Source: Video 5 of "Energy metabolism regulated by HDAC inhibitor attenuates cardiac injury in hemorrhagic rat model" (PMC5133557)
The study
The authors study energy metabolism in the heart after severe blood loss, using bleeding rats and cultured rat cardiomyoblasts (H9c2) under chemical hypoxia. They test the histone deacetylase inhibitor valproic acid (VPA) and ask whether the mitochondrial protein MCL-1, and Tim50, which is involved in importing an MCL-1 isoform into the mitochondrial matrix, play a part.

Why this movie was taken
It is a control in a gene-silencing series. The live H9c2 cells were transfected with non-targeting siRNA, subjected to hypoxic injury (CoCl2, 2 mmol/L, in the general methods) and given no VPA. Companion movies show cells with VPA, or with MCL-1 or Tim50 silenced. Green shows mitochondria; the text available does not name the dye. Single panel, DeltaVision microscope. The printed clock runs from 0 to about 9 h over 55 frames, so about 10 min apart. When hypoxia began relative to the clock is not stated. A scale bar is drawn but its length is not given.

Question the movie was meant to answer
What happens, if anything, to the form, distribution and signal of the mitochondria over these hours in control cells without VPA, and when?

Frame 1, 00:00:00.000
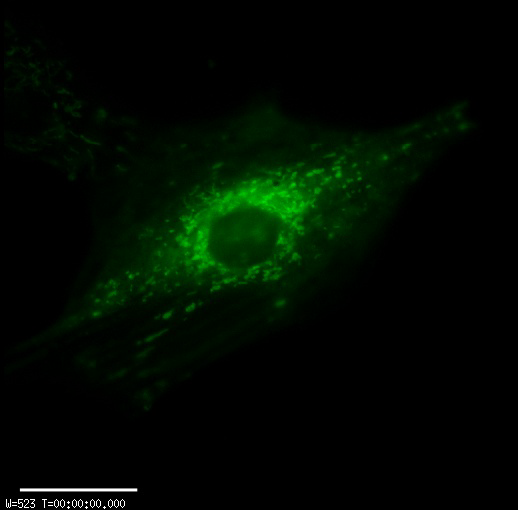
This H9c2 cardiomyoblast carries its energy supply in a mitochondrial network that fusion and fission constantly remodel and that motors move along microtubules. The organelles respire to make ATP, and their inner-membrane potential also drives Tim50-dependent protein import. In other work, matrix MCL-1 supports respiration and inner-membrane structure, while outer-membrane MCL-1 restrains apoptosis. CoCl2 stabilises HIF-1α and generates oxidants, imitating part of the hypoxic response without necessarily removing oxygen. With both proteins left unsilenced and no VPA, this cell shows how the network fares under injury alone.

At the clock's start the cell is still spread and anchored, with long tapering processes and an intact-looking oval nucleus that excludes most of the signal. Its mitochondria crowd around the nucleus, most densely along one flank, and thin out into the processes, where they lie parallel to the cell's long axis, probably along cytoskeletal tracks. Most resolvable ones are short rods and dots, so the network is already fairly fragmented; a dimmer neighbour has some longer threads. Because the time of CoCl2 addition is unknown, this may be early injury, a transfection effect or this cell's resting state. The unnamed dye means that brightness cannot yet be read as membrane potential.

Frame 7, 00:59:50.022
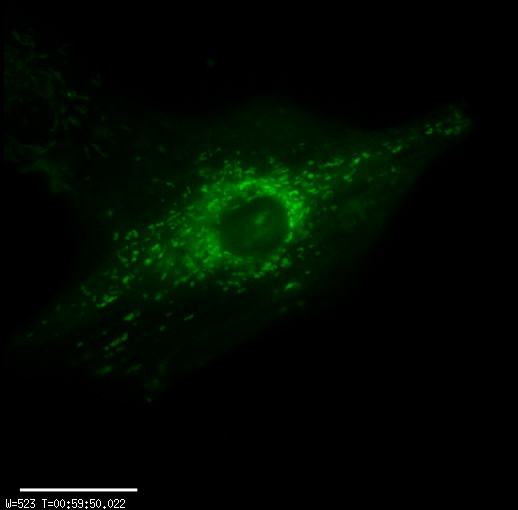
The cardiomyoblast is still moving and redistributing its mitochondria, so the transport machinery and the energy it needs have not failed in this first hour. The dense mass flanking the nucleus first tightens into a compact patch over 10 to 30 minutes, then loosens. By the hour, separate rods and dots ring the nucleus more evenly and spread into the cytoplasm behind it, while the nucleus has shifted about 2 µm toward the opposite, distal process. The rear cytoplasm gains most, probably through kinesin-driven delivery along microtubules. In the distal process the organelles mainly come into sharper focus at the hour; its share of the signal hardly rises, so new delivery to its tip is not shown.

The organelles remain short, with no clear further fragmentation; they look more distinct partly because they are less crowded. Perinuclear signal falls by about a tenth, and the whole cell's signal falls nearly as much, so dispersal alone does not explain it; bleaching or falling potential could. The cell stays spread, its nucleus shows no shrinkage, and only a small edge protrusion has smoothed away. Any CoCl2 injury is therefore not yet causing collapse here.

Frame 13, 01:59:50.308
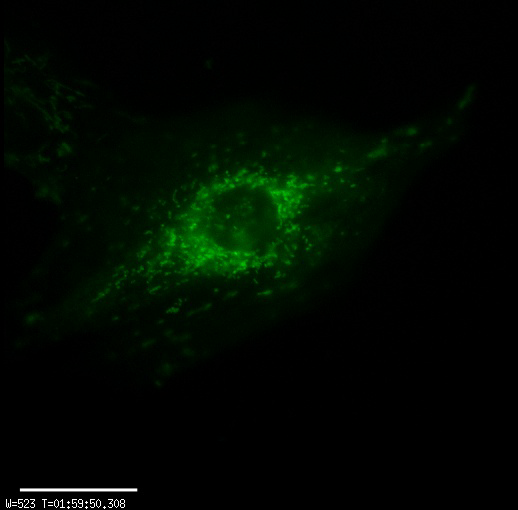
The cardiomyoblast is drawing more of its mitochondria in around the nucleus while still reshaping its edge. Over the second half of the hour, the rods and dots trailing behind the nucleus condense into a broad crescent along its rear and lower flank, leaving the rear cytoplasm sparser. The distal process also loses most of its tip cluster as the tip narrows and bends outward. Its signal falls by about a third while the whole cell's falls by a tenth, so organelles have left it as well as blurred. Dynein-driven retrieval is a plausible cause. In tumour cells, perinuclear gathering was reported after 72 hours of low oxygen [PMC5406405], far longer than this, so a hypoxic response is only a guess.

Many perinuclear mitochondria now look like finer dots, consistent with slightly more fission but not proof of it. Dots appearing over the nucleus probably lie above or below it. The neighbour keeps threads, so fragmentation is not uniform. Perinuclear signal persists, and the cell stays spread with an unshrunken nucleus: reorganisation, not yet collapse.

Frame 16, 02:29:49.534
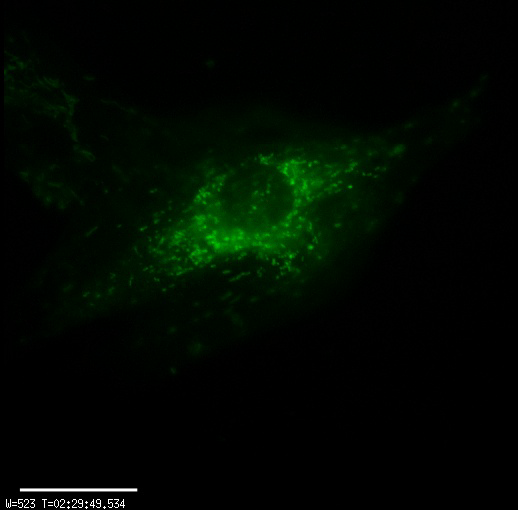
The cardiomyoblast is pulling in its rear margin and shifting its body toward the distal process, carrying its nucleus and mitochondria forward together. Over the half hour the nucleus advances about 4 µm in that direction and the process tip reaches slightly farther and thins. Behind it, the thin cytoplasm between the rear process and the lower protrusion draws in by roughly 8 µm, about half a nuclear length, opening a notch in the margin. Actomyosin probably pulls in the rear, and cytoskeletal links may move the nucleus; this could be slow migration or a single swing of the nucleus. Some of the perinuclear gathering may therefore be organelles swept along with the cell body.

The mitochondria become less evenly arranged around the nucleus: one group extends into the base of the process, another packs behind and below, and the flank between them thins. The distal tip keeps only faint dots, so any extra supply is near the process base rather than its end. The organelles remain dots and short rods, without clear further fission or swelling, while the neighbour retains threads. Continued movement and an unshrunken nucleus argue against energetic collapse so far.

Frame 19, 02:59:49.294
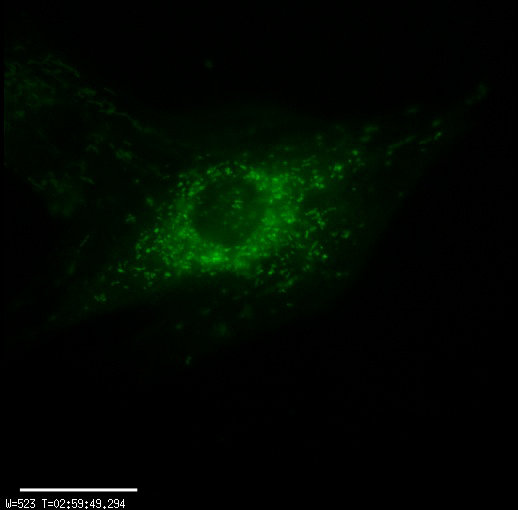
The cardiomyoblast has reversed its nuclear movement and is loosening the mitochondria packed around the nucleus. The nucleus drifts back about 5 µm from the process base over the half hour, to about where it began, while the distal tip barely moves and the notched rear margin keeps drawing in slowly. The nucleus is therefore moving to and fro rather than steadily forward, more probably as actomyosin and microtubule forces change between the cell's anchored ends.

Mitochondria first form a more continuous ring around the nucleus, then the dense crescent behind and below it loosens in the last ten minutes. Separate rods and dots now occupy the cytoplasm vacated by the nucleus, where some were simply left behind as it withdrew. Short rods are clearer in the distal process, but that process holds no more of the cell's signal than before, about 2%, its lowest so far. The loosening is therefore local, and renewed outward transport is not shown. The brightest perinuclear patches dim, as loosening would produce, though bleaching or potential loss remains possible. Fragmentation has not clearly advanced, and the neighbour keeps its threads.

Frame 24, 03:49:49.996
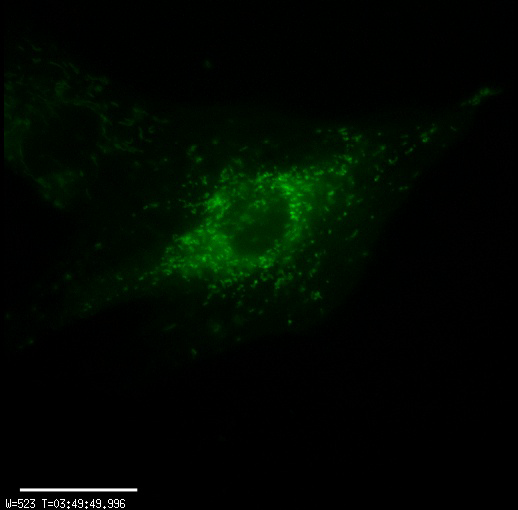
The cardiomyoblast is moving its nucleus toward the distal process again and restocking that process with mitochondria, so both nuclear positioning and organelle transport still work nearly four hours in. The renewed advance supports to-and-fro nuclear movement between anchored ends, since the cell outline shifts much less than the nucleus.

The mitochondria stay in a fairly even ring for the first 20 minutes, then gather into two masses along the cell's long axis, one behind the nucleus and one reaching into the process base. Microtubule tracks aligned with cell tension could produce this, although the moving nucleus may also displace organelles. Over the last 20 minutes a small cluster builds at the process tip as it reaches farther, consistent with kinesin-driven delivery to a site extending its edge.

Individual organelles remain dots and short rods, without clear swelling or further fission, and the neighbour keeps its threads. Dots over the nucleus partly hide its rear margin, but it shows no convincing shrinkage.

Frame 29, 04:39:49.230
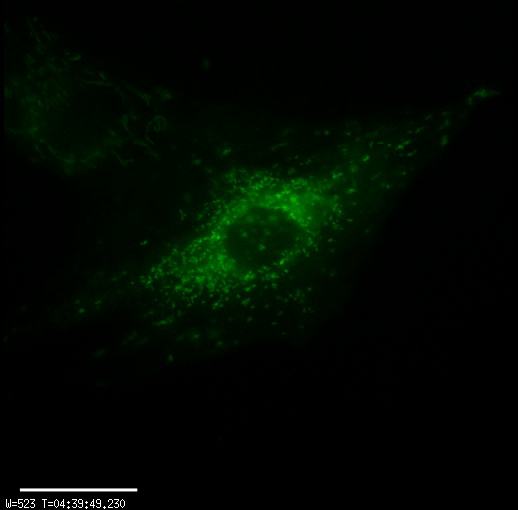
The cardiomyoblast is rebalancing its mitochondria along its long axis rather than losing them. The group behind the nucleus stays dense for about 20 minutes, then loosens into separate dots. By the end of the interval, a denser band has formed over the nucleus's upper margin toward the process base, while the opposite flank thins. Motor transport probably contributes, but the nucleus also turns and shifts slightly, pushing its surroundings aside. Short rods still line the process, and the tip keeps its cluster, so this outward supply is lasting longer than the first.

Perinuclear organelles look like finer dots in the final frame after appearing more rod-like ten minutes earlier; that is too brief to establish fission, and focus could explain it. The nuclear margin is clear again, without convincing shrinkage. The neighbour also remodels, showing long curved threads and finally one small loop. Oxidative stress can make ring-shaped mitochondria in other cells, but this may simply be a curled thread.

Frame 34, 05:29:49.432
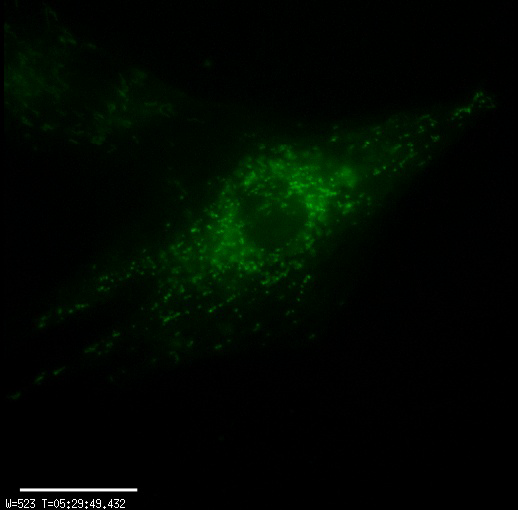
The cardiomyoblast is now supplying both ends, spreading its mitochondria from the nuclear region into two slender rear processes as well as the distal one. The upper rear process already held some organelles and fills further. The lower one, which held none beyond its base at the start, carries a rod more than 20 µm out within about ten minutes, and a single-file row follows over the next 20. This is expected of kinesin-driven transport on microtubule bundles, although the outermost rod lies where the process leaves the view and could have come back from beyond it. The lower process was barely visible before, so it may have newly extended or thickened. The distal process keeps its tip cluster, and its share of the cell's signal rises by about half, so the resolved organelles reach their widest spread so far.

The perinuclear mass loosens and dims slightly as the nucleus moves about 4 µm toward the distal process, mostly in the last 20 to 30 minutes. Dispersal fits this, but bleaching or falling potential remains possible. The fine dots seen around the nucleus at the last note have given way to coarser dots and short rods, which weakens the case for fission then. The neighbour's threads look shorter and blurrier only at the end, so its fragmentation is unproven. The nucleus, partly overlain by mitochondria, shows no convincing shrinkage.

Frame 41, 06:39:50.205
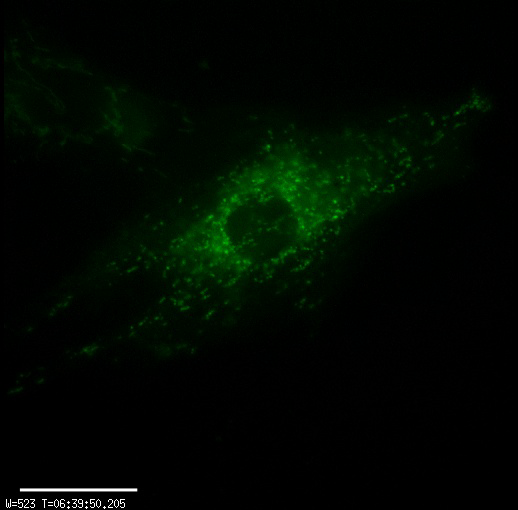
The cardiomyoblast is spreading a new corner of thin cytoplasm from the lower side of its distal process and stocking that widened process with mitochondria, so transport still works well past six hours. The corner extends between about 6 h and 6 h 20 min, probably by actin-driven spreading. The nucleus holds its place for about 40 minutes, then drifts back about 3 µm from that process, continuing its to-and-fro movement. Mitochondria form an even ring, then pack behind the nucleus, and finally spread forward through the process base as separate dots and short rods. This forward spread opposes the nuclear drift, so organelles are not simply being carried with the nucleus; outward transport or flattening of the process probably contributes. The tip cluster thins midway and then returns, while the rear rows persist but become patchier.

Diffuse signal lies on the nucleus's distal side, probably from organelles out of focus in thicker cytoplasm. It is no stronger overall than an hour earlier, and many organelles remain distinct against it, so dye leakage is not indicated. The neighbour again shows long threads, so its earlier shortening was probably focus rather than fission. The nucleus remains oval and unshrunken, with no sign of collapse.

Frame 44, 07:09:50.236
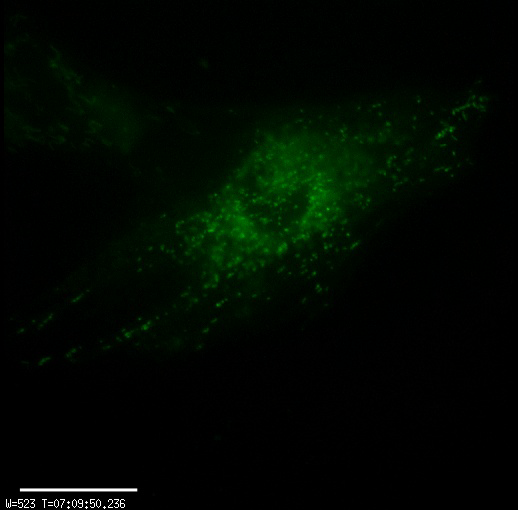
The cardiomyoblast is moving its nucleus toward the distal process again while pushing mitochondria to that process's far end. The nucleus advances about 7 µm through the half hour, its largest swing so far. Over the last 20 minutes, dots and short rods spread from the tip into its broad lower corner, leaving the process base sparser. At the tip some form longer chains, through end-to-end alignment or fusion; either way, outward transport persists past seven hours. The lower rear process swings toward its partner and its end draws in slightly, probably as its anchorage shifts under actomyosin tension, yet both keep their rows of mitochondria.

Around the nucleus, organelles begin to look like dimmer dots within a haze. The cell's total signal holds steady while peripheral organelles stay sharp, so this is a local loss of sharpness rather than bleaching. The cell body may be thickening and lifting mitochondria out of focus as it rides forward, but local dye leakage remains possible. By the end, mitochondria overlie much of the nucleus's upper margin, so its smaller clear area is not evidence of shrinkage. The neighbour's blur likewise leaves its apparently shorter rods inconclusive.

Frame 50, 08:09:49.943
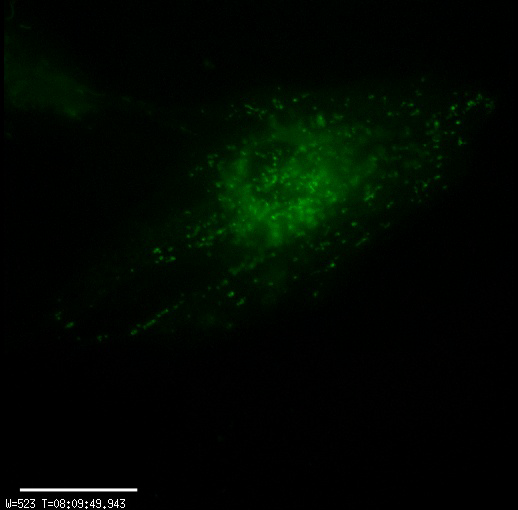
The cardiomyoblast now keeps its nucleus forward while the mitochondria around it lose their outlines, a change confined to the cell body. Perinuclear organelles blur into a compact hazy mass, mostly in the last 30 minutes, while those in the processes stay as sharp as before and the cell's total signal falls only a few per cent. A thickening cell centre, lifting organelles out of the focal plane, is therefore the likelier cause; dye leaking from perinuclear mitochondria alone remains possible. Bleaching would have dimmed both regions.

At the rear, mitochondria stay near the ends of both processes for about 40 minutes, then the outermost ones pull inward over the last 20. Faint cytoplasm still reaches the edge of view beyond them, so this is organelle retrieval at least in part, not clear shortening of the cell. Others still line the lower process in single file, occupy the distal process, and newly appear along the upper flank beside the nucleus, so distribution has not collapsed inward. Most remain dots and short rods, with no convincing further fission.

A band of dots crosses the nucleus and shifts over it; midway, the nuclear oval shows around them, which supports overlap rather than shrinkage. The neighbour draws away, still joined by a thin strand holding a few stretched rods, and its threads blur out, so its network cannot be judged.

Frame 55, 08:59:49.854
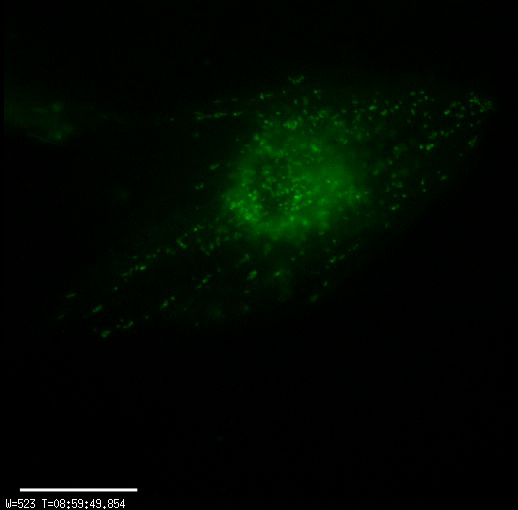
The cardiomyoblast ends nine hours still carrying mitochondria into its processes, without collapse, though far more lie at its distal end than at its rear. Its rearmost organelles reappear farther out within ten minutes, remain there for about 20 more, then draw back by the end. Faint cytoplasm still extends beyond them, so they are probably shuttling within a standing process rather than marking its retraction.

New rows of short rods line the upper flank toward the neighbour, probably following microtubules along a tensioned edge, while the distal tip stays supplied. Around the nucleus, which stays forward, mitochondria form a rounder, hazier mass. Its brightness does not fall and the peripheral organelles stay sharp, consistent with a thicker cell centre, though local dye leakage remains possible.

Dots keep rearranging across the nucleus, dividing its dark area without establishing shrinkage or lobing. A longer thread below the body lasts about 20 minutes, then gives way to separate dots; fission or focus could explain this. Resolved organelles are still typically 1 to 1.5 µm long, close to their first length, so fragmentation is marked but not clearly progressive, and transport argues against complete energetic failure. Without a potential-specific signal, subtler injury remains possible.

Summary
This H9c2 cardiomyoblast's mitochondria make ATP, which powers the motors that redistribute them and the actomyosin that shapes the cell. At 0 h they were already mostly short rods and dots, packed around the nucleus. They spread toward the rear by 1 h and gathered inward by 2 to 3 h, as the rear margin drew in and became notched between 2 and 2.5 h. From about 3.5 h they restocked the distal process, and from about 5 h they lined two rear processes, probably along microtubules. The nucleus moved to and fro by 3 to 7 µm: forward by 2.5 h, back by 3 h, forward by 3 h 50 and again by 5.5 to 6 h, back by 6 h 40, then about 7 µm forward by 7 h 10, where it roughly stayed. The distal process broadened from 6 h. Its share of the cell's signal rose from about 2% at 3 h to 9% at 9 h, while the rear processes' share fell to about 1%, so the cell became polarised toward its distal end. After 7 h the perinuclear organelles blurred into a haze, while peripheral ones stayed sharp. The cell stayed spread, with no convincing nuclear shrinkage. Injury, if progressing, did not stop transport or cause collapse.

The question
The movie answers this partly. Distribution changes most: perinuclear gathering (1 to 3 h), slow restocking of the processes (3.5 to 6 h), then a lasting bias toward the distal process (7 to 9 h). Form changes little: resolved mitochondria stay about 1.3 to 1.5 µm long throughout, near the resolution limit, with no elongated network and no proven progressive fission. Whole-cell signal falls by about a quarter over the first 4.5 h and then levels off. A VPA-treated companion cell fades similarly, so bleaching or dye loss could suffice and loss of potential is not shown. The later perinuclear haze, clearest from about 8 h, comes without a matching fall in total signal. In a companion movie with MCL-1 silenced and no VPA, a spread cell rounds into a bright, blurred mass within about 10 min near 6 h; nothing like that happens here. One main cell, and no uninjured cell, cannot show what hypoxia caused.

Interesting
1. The nucleus swings along the cell's axis, and after 7 h it settles nearer the distal process, which has widened and holds more mitochondria. This could be the start of migration, driven by alternating actomyosin and microtubule pulls. I am confident of the movement, not its cause. Labelling the nucleus and actin, then inhibiting myosin II or dynein, would test it.

2. Late on, peripheral mitochondria stay sharp while the perinuclear ones blur into haze (from about 7 h 10, clearest from 8 h). This could mean regional depolarisation with dye leakage, or simply a thickened centre. I favour thickening, with moderate confidence, because total signal hardly changes. Z-stacks with a potential-sensitive dye beside a matrix-targeted fluorescent protein would separate them.

3. The dimmer neighbour keeps longer threads, typically 2 to 3 µm while it is in focus, and one small loop appears at 4 h 40, while the main cell stays fragmented. Cells may differ in fission activity, dye loading or siRNA uptake; the loop could be a stress-induced ring or a curled thread. The contrast is moderately secure, its cause unknown. Many cells imaged before and after CoCl2, with labelled siRNA and Drp1 inhibition, would test this.

